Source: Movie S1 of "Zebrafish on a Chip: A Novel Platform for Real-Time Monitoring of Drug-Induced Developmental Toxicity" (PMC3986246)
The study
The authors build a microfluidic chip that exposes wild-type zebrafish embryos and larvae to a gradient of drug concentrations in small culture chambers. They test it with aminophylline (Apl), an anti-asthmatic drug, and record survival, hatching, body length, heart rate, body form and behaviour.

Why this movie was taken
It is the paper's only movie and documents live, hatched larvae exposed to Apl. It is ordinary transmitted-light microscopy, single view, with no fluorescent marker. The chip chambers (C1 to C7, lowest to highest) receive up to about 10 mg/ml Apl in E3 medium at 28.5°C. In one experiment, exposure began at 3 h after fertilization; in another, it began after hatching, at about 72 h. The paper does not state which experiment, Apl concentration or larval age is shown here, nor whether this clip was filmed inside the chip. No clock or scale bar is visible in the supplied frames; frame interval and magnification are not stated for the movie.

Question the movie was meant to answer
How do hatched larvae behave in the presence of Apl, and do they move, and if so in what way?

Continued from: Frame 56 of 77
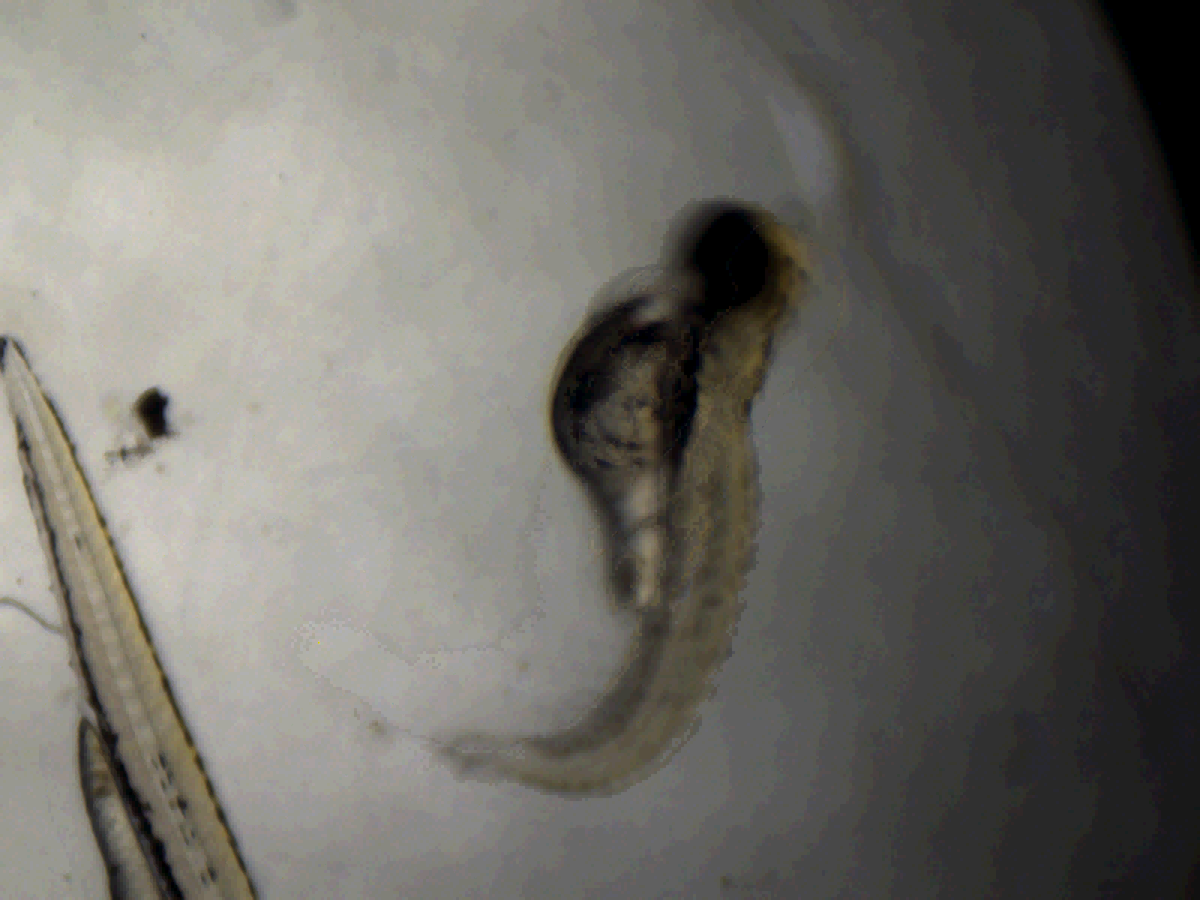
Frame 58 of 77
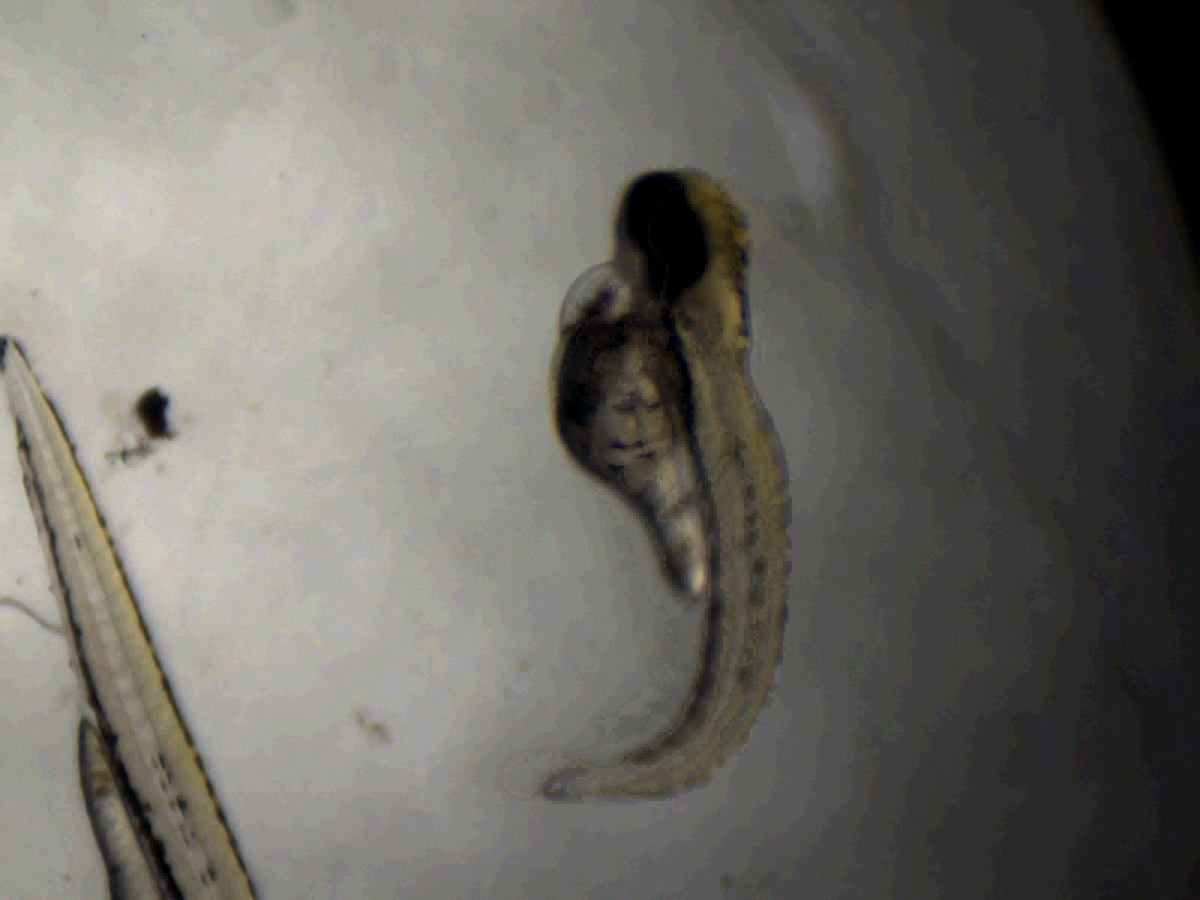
The larva's bout is running down: drive to the trunk muscles is probably falling while water drag brakes the turn. The body rotates about 12 degrees, then about 6, with the head still moving toward the belly side and the tail toward the back, as the outlines sharpen. The yolk stays almost in place, so this slow phase again pivots the animal rather than moving it forward. Weak residual strokes or brief coasting could each sustain it. The eye-to-tail distance hardly changes as the movement eases, again favouring a lasting bend over an active stroke, though sustained contraction is not excluded.

The clearer side view shows the bulge over the heart as a thin-walled, transparent sac with a dark patch inside. The patch sits where branched pigment cells lay in the sharper resting frames just before this turn, so it is probably melanophores rather than the heart. The sac itself fits fluid around the heart, a possible sign of poor circulation or drug toxicity. No heartbeat can be claimed.

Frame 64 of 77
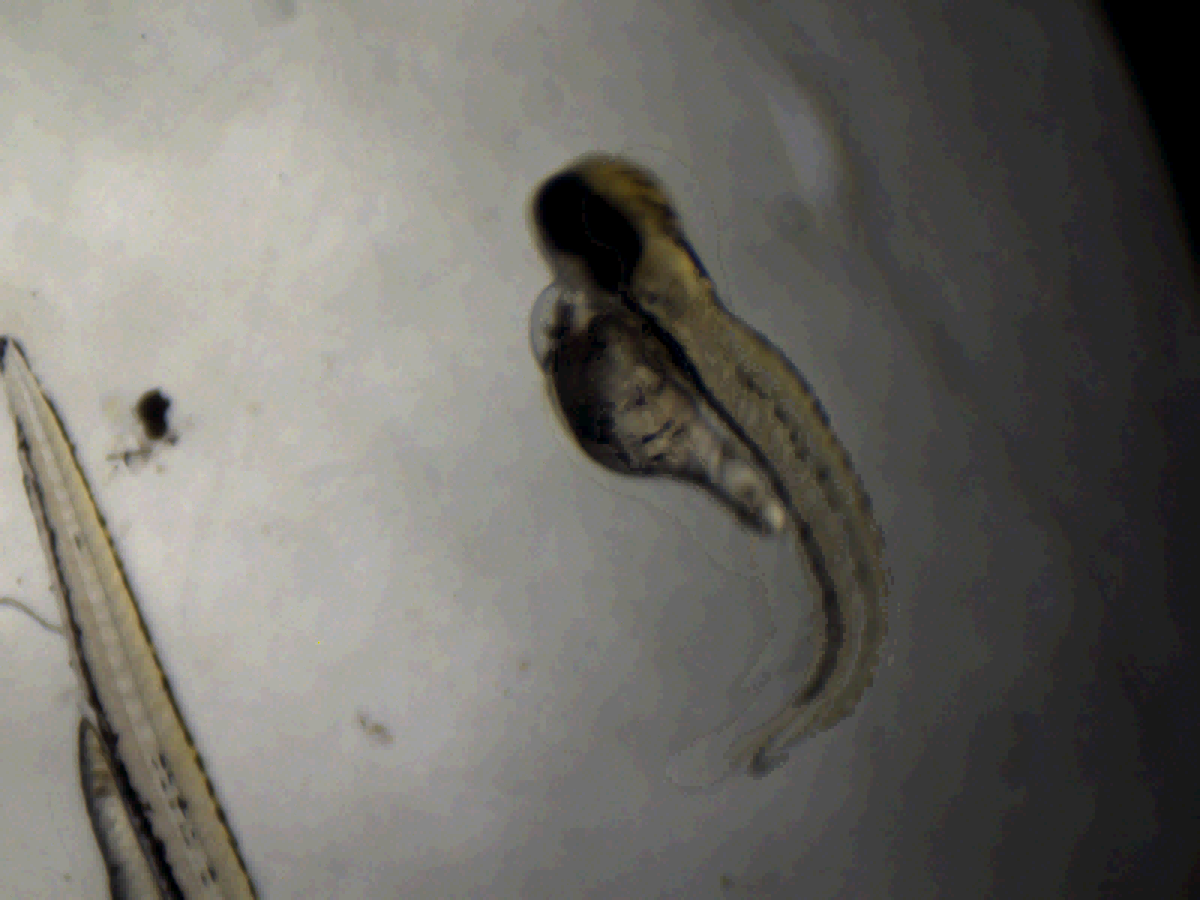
The larva's motor circuits fall quiet, then drive another bout. The last turn fades after roughly 8 degrees, the body holds almost still for about three frames, and it then swings about 20 degrees over two frames. The head again moves toward the belly side and the tail toward the back while the yolk shifts only slightly. The whole body blurs at onset, so this bout shows no head-to-tail order. The curve persists through rest and movement, still favouring a fixed bend over tonic contraction.

The sharp pause shows two otoliths in the ear. The dark patch over the heart has branched, star-like edges and holds its shape, which supports melanophores on or behind the sac wall rather than the heart. Similar branched melanophores sit on the yolk, with pigment spread into their arms. In other work, cAMP signalling drives pigment dispersal (PMC9693263), but lighting and normal patterning also affect this, so it is not evidence of drug action. No heartbeat can be resolved.

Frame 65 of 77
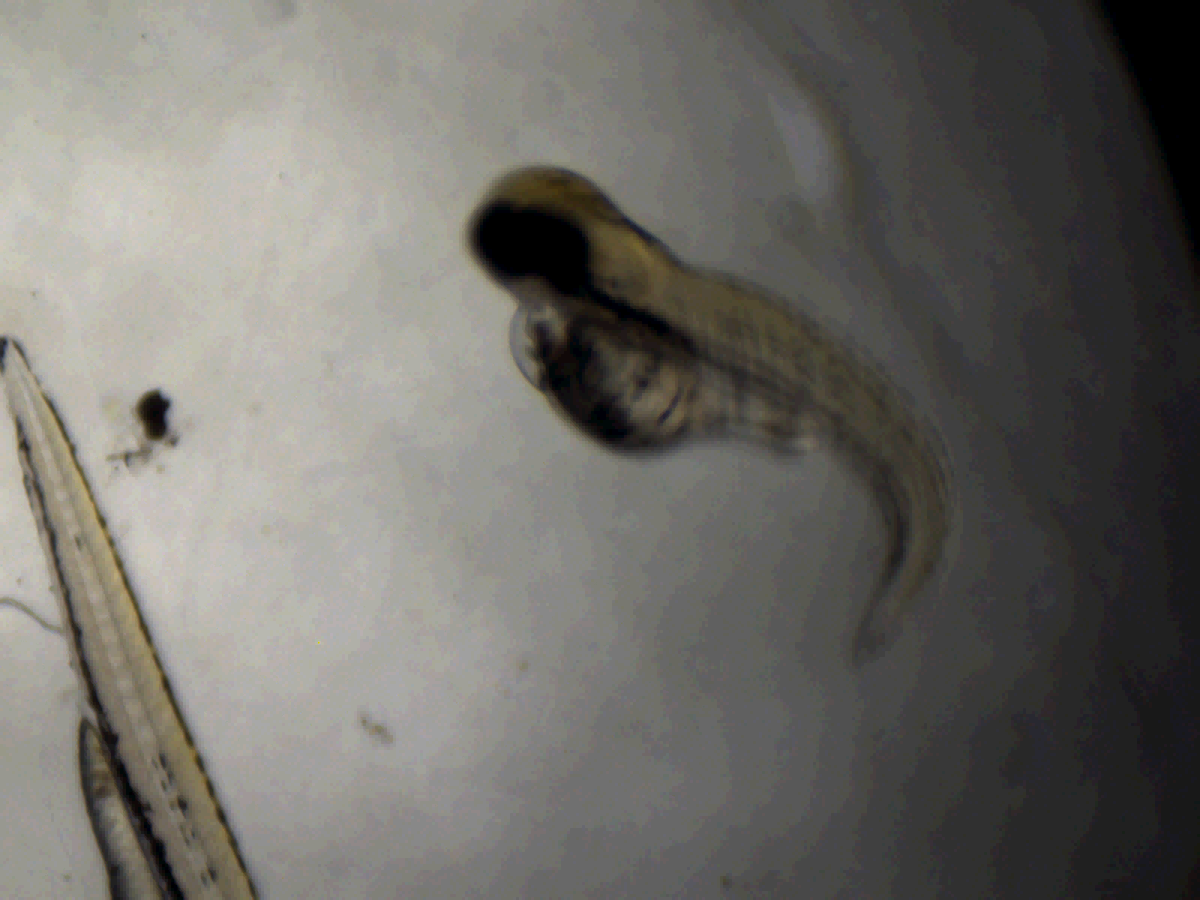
The larva's motor circuits are still driving the bout that began just before. The body turns about another 20 degrees in one frame interval, head toward the belly side and tail toward the back, with no sign yet of slowing. The pericardial sac and front of the yolk stay clearest while the yolk extension, trunk and tail smear. The turn therefore pivots around the heavy front of the body, and muscle force again gives little travel.

The eye-to-tail-tip distance looks slightly shorter, mostly behind the yolk extension, while the overall curve is kept. A left-right stroke carrying the tail along the viewing direction would probably foreshorten it this way. Extra flexion, or a faint tip lost in blur, could also do so, so the fixed-bend reading stands. The eyes merge further, suggesting a slight roll with the turn.

The dark patch in the sac turns with its wall and keeps its shape, supporting melanophores rather than heart. No heartbeat can be read.

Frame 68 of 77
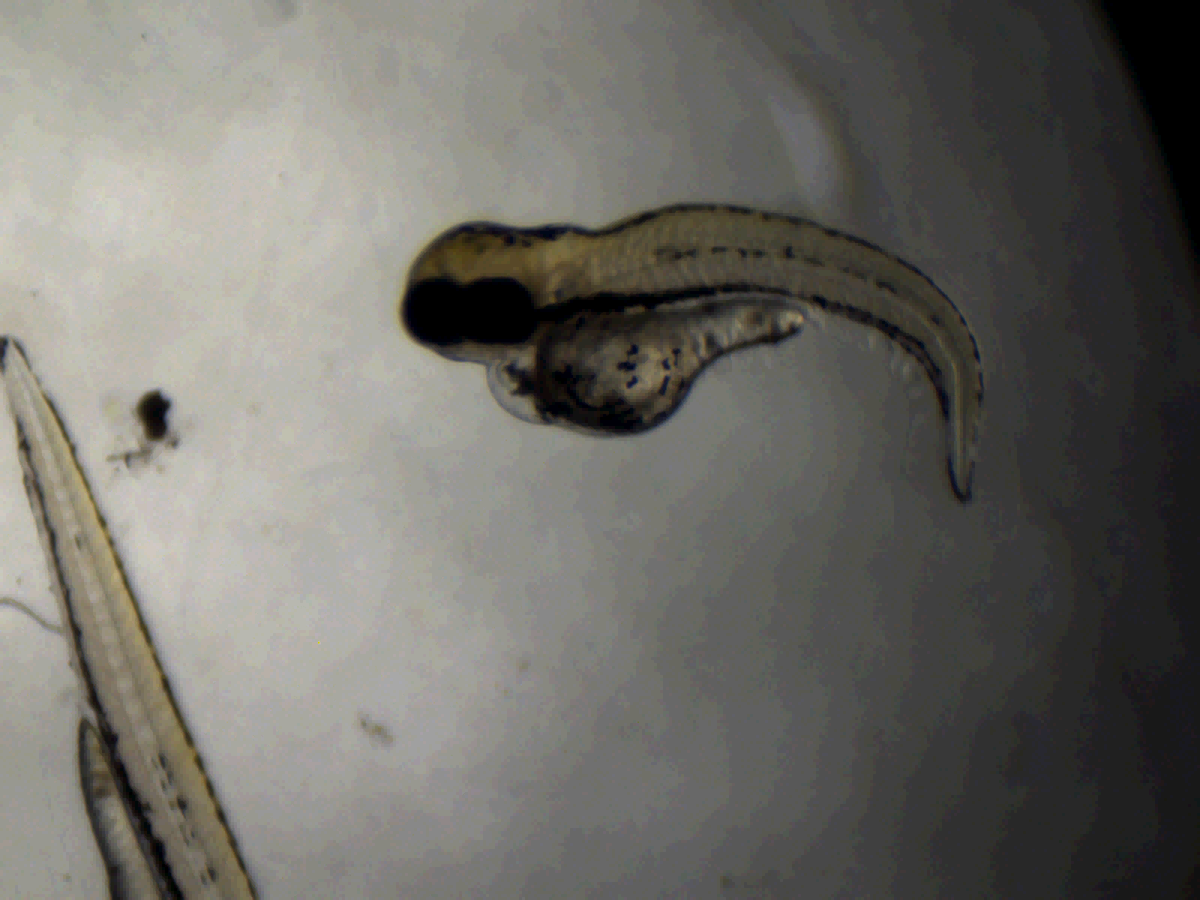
The larva's motor circuits pause only briefly before firing again. The last bout eases with about 10 degrees of turning, and the body then holds almost still for a frame interval. The next bout swings it about 20 degrees in one interval, again with the head toward the belly side and the tail toward the back. The yolk scarcely moves and the neighbour stays still, so trunk muscle force still goes mainly into pivoting.

At this onset the tail end smears while the head, yolk and forward trunk stay sharp. That gives no support to a head-to-tail order; a left-right tail beat along the viewing direction is probable, since the tail moves farthest.

After the swing, the eyes separate into two lobes, so the larva has also rolled. Segment boundaries and the lateral melanophore stripe follow the curved trunk smoothly, so segmentation looks preserved there. The curve again outlasts the brief rest, favouring a fixed bend, though tonic contraction remains possible. The sac over the heart persists, without a readable heartbeat.

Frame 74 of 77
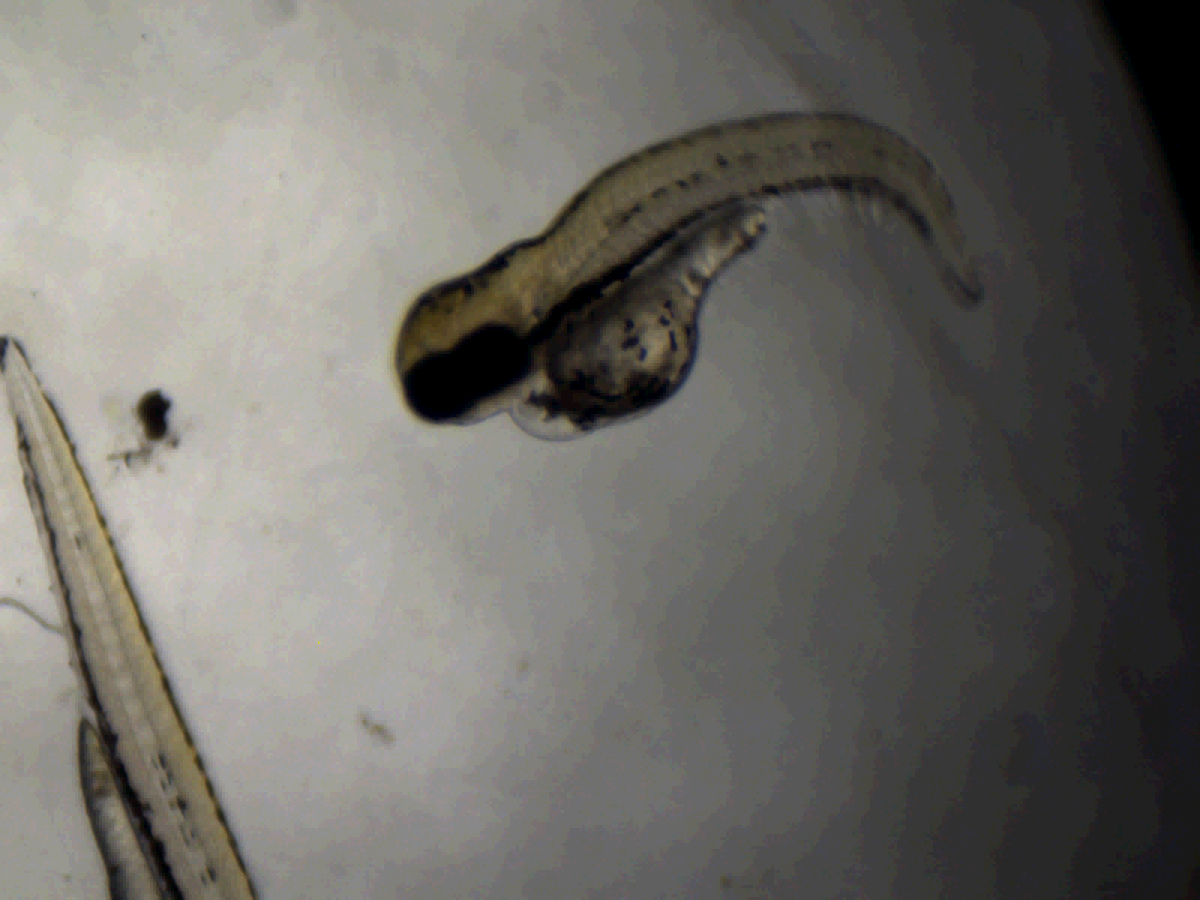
The larva's motor circuits stay quiet for about four frame intervals, then drive another strong bout. The body scarcely moves from one resting frame to the next, then blurs along its whole length and within two frames has turned roughly 30 degrees. The head again goes toward the belly side and the tail toward the back, while the yolk stays almost in place. The turns now add up to about 430 degrees, nearly one and a fifth circles, so repeated one-way pivoting, rather than travel, is this larva's main movement here. The bend probably biases it, though a lopsided motor command could too.

As the head and yolk sharpen, the rear trunk and tail remain soft, suggesting that the tail is still beating or has swung out of focus. The eye-to-tail distance shortens only slightly, which foreshortening could explain. The unrelaxed curve through rest still favours a fixed deformity over tonic contraction. The clear sac over the heart persists, without a readable heartbeat.

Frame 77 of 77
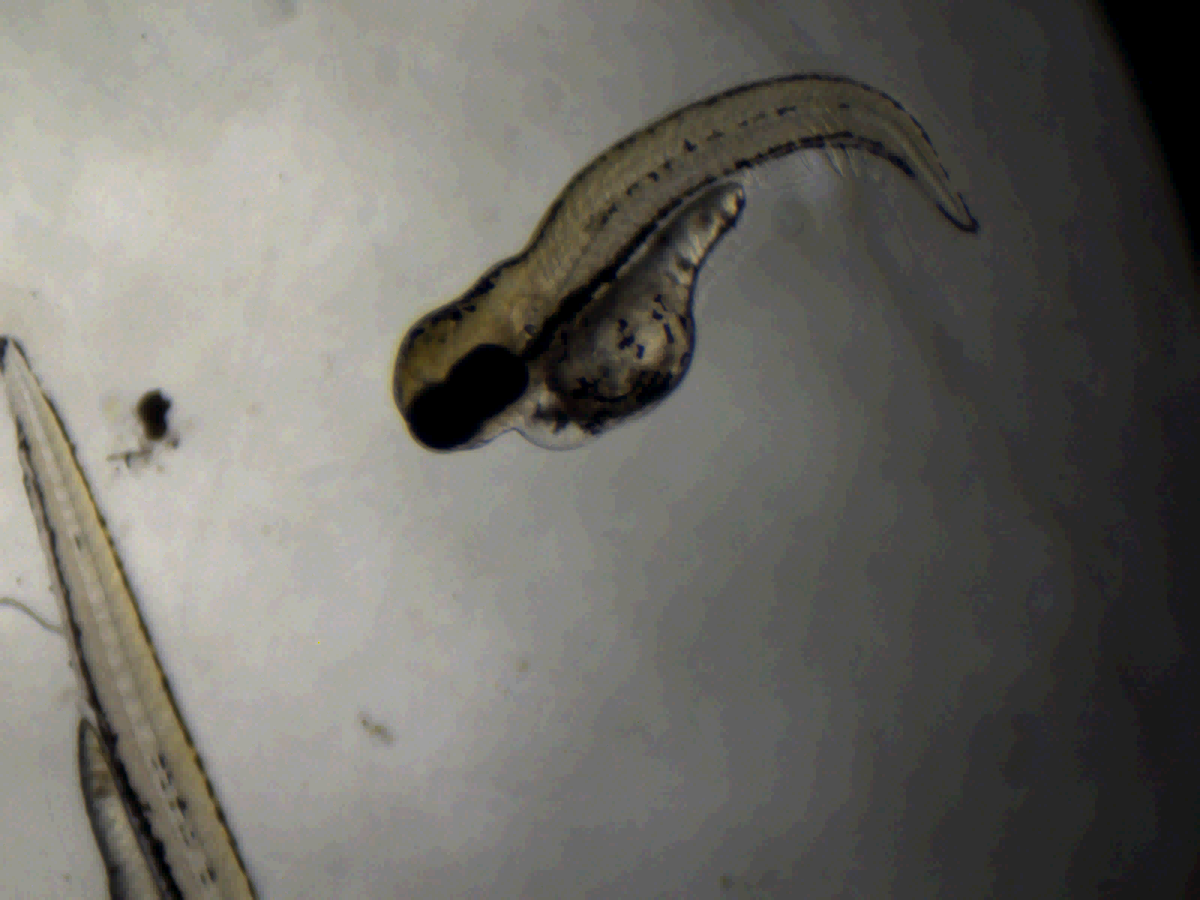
The larva's last bout ends as drive to the trunk muscles falls and water drag stops the body. It turns about 10 degrees more in the usual sense, head toward the belly side and tail toward the back, then lies almost still for the final frame interval. The trunk and tail sharpen again, and the eye-to-tail distance lengthens slightly. This fits a tail returning from a left-right stroke along the viewing direction, so the earlier shortening was probably foreshortening, although a small roll could contribute.

At rest the belly-ward curve remains, with orderly segment boundaries and a pleated fin fold. A lasting axial bend is still likelier than tonic contraction. The sac over the heart persists, with no readable heartbeat.

Overall, this larva moves in repeated bouts, so its motor circuits and muscles work, but it mostly pivots one way instead of travelling. The bent body probably explains that; without an untreated control or known dose, the movie alone cannot assign it to aminophylline.

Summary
A zebrafish larva swims when hindbrain and spinal circuits contract left and right trunk muscles alternately around the notochord. This larva, side-lying and still carrying yolk, switches those muscles on and off repeatedly. Turns lasting one to a few frames alternate with rests of up to about five frames (three equally long ones end at frames 43, 54 and 72); the frame interval is unknown. Every clear turn takes the head toward the belly side and the tail toward the back. From frame 1 to 77 the body rotates about 440 degrees, a little over one and a fifth circles. The yolk stays within about a fifth of a body length. Rests show only slight passive drift, and in one (frames 50 to 54) a slow roll. The belly-ward curve persists through rest and movement, so a fixed axial bend probably turns tail thrust into pivoting, though sustained contraction or a biased motor command remains possible. Left-right beats were not resolved. No head-to-tail order can be claimed: at many onsets the head, trunk or tail seems to move first according to its place in the picture, as camera readout would produce. The bout pattern continues to frame 76, with no clear fatigue.

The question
The movie answers partly. This hatched larva does move, in abrupt self-powered bouts that spin it one way almost on the spot (frames 5, 12, 33, 49, 74), separated by rests (for example before frames 39 and 44). Neighbours and distant debris stay in place, arguing against bulk flow. Motor neurons and muscle therefore still work, but swimming is inefficient. The partly visible neighbours show no obvious movement throughout, so the behaviour cannot be assumed for all larvae. Dose, age, speed and the trigger for each bout are unknown, and there is no untreated control, so the movie cannot show that aminophylline causes the circling.

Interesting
The belly-ward bend outlasts every rest, and the notochord follows it smoothly (frame 39). Circling could be mostly mechanical, from a misshapen axis; I am moderately sure. A neural cause is a real rival: manganese-treated larvae also float on their sides, show curved spines and circle, with prolonged motor bursting as a proposed cause of the circling, and many straighten after washout (PMC4213728). Anaesthetic or a muscle blocker would relax a contraction but not a deformity; washout and high-speed dorsal filming would also help.

A clear, thin-walled sac persists over the heart (frames 1, 58, 77). It could be pericardial fluid from weak circulation or drug toxicity. In other work, a high aminophylline dose injected at the one- to two-cell stage gave pericardial oedema in 14% of embryos (PMC5688754), by a different exposure route. I am fairly sure of the sac, unsure of its cause. Sac area, heart rate and blood flow could be measured at higher frame rate across doses, with controls.

The yolk extension stands away from the trunk, and the ventral fin fold is pleated (frames 39, 77). The bend may buckle the fold, or both tissues may have developed abnormally; my confidence is low. Age-matched controls, imaging of fin-fold fibres and gut, and exposure before versus after hatching would help separate these.

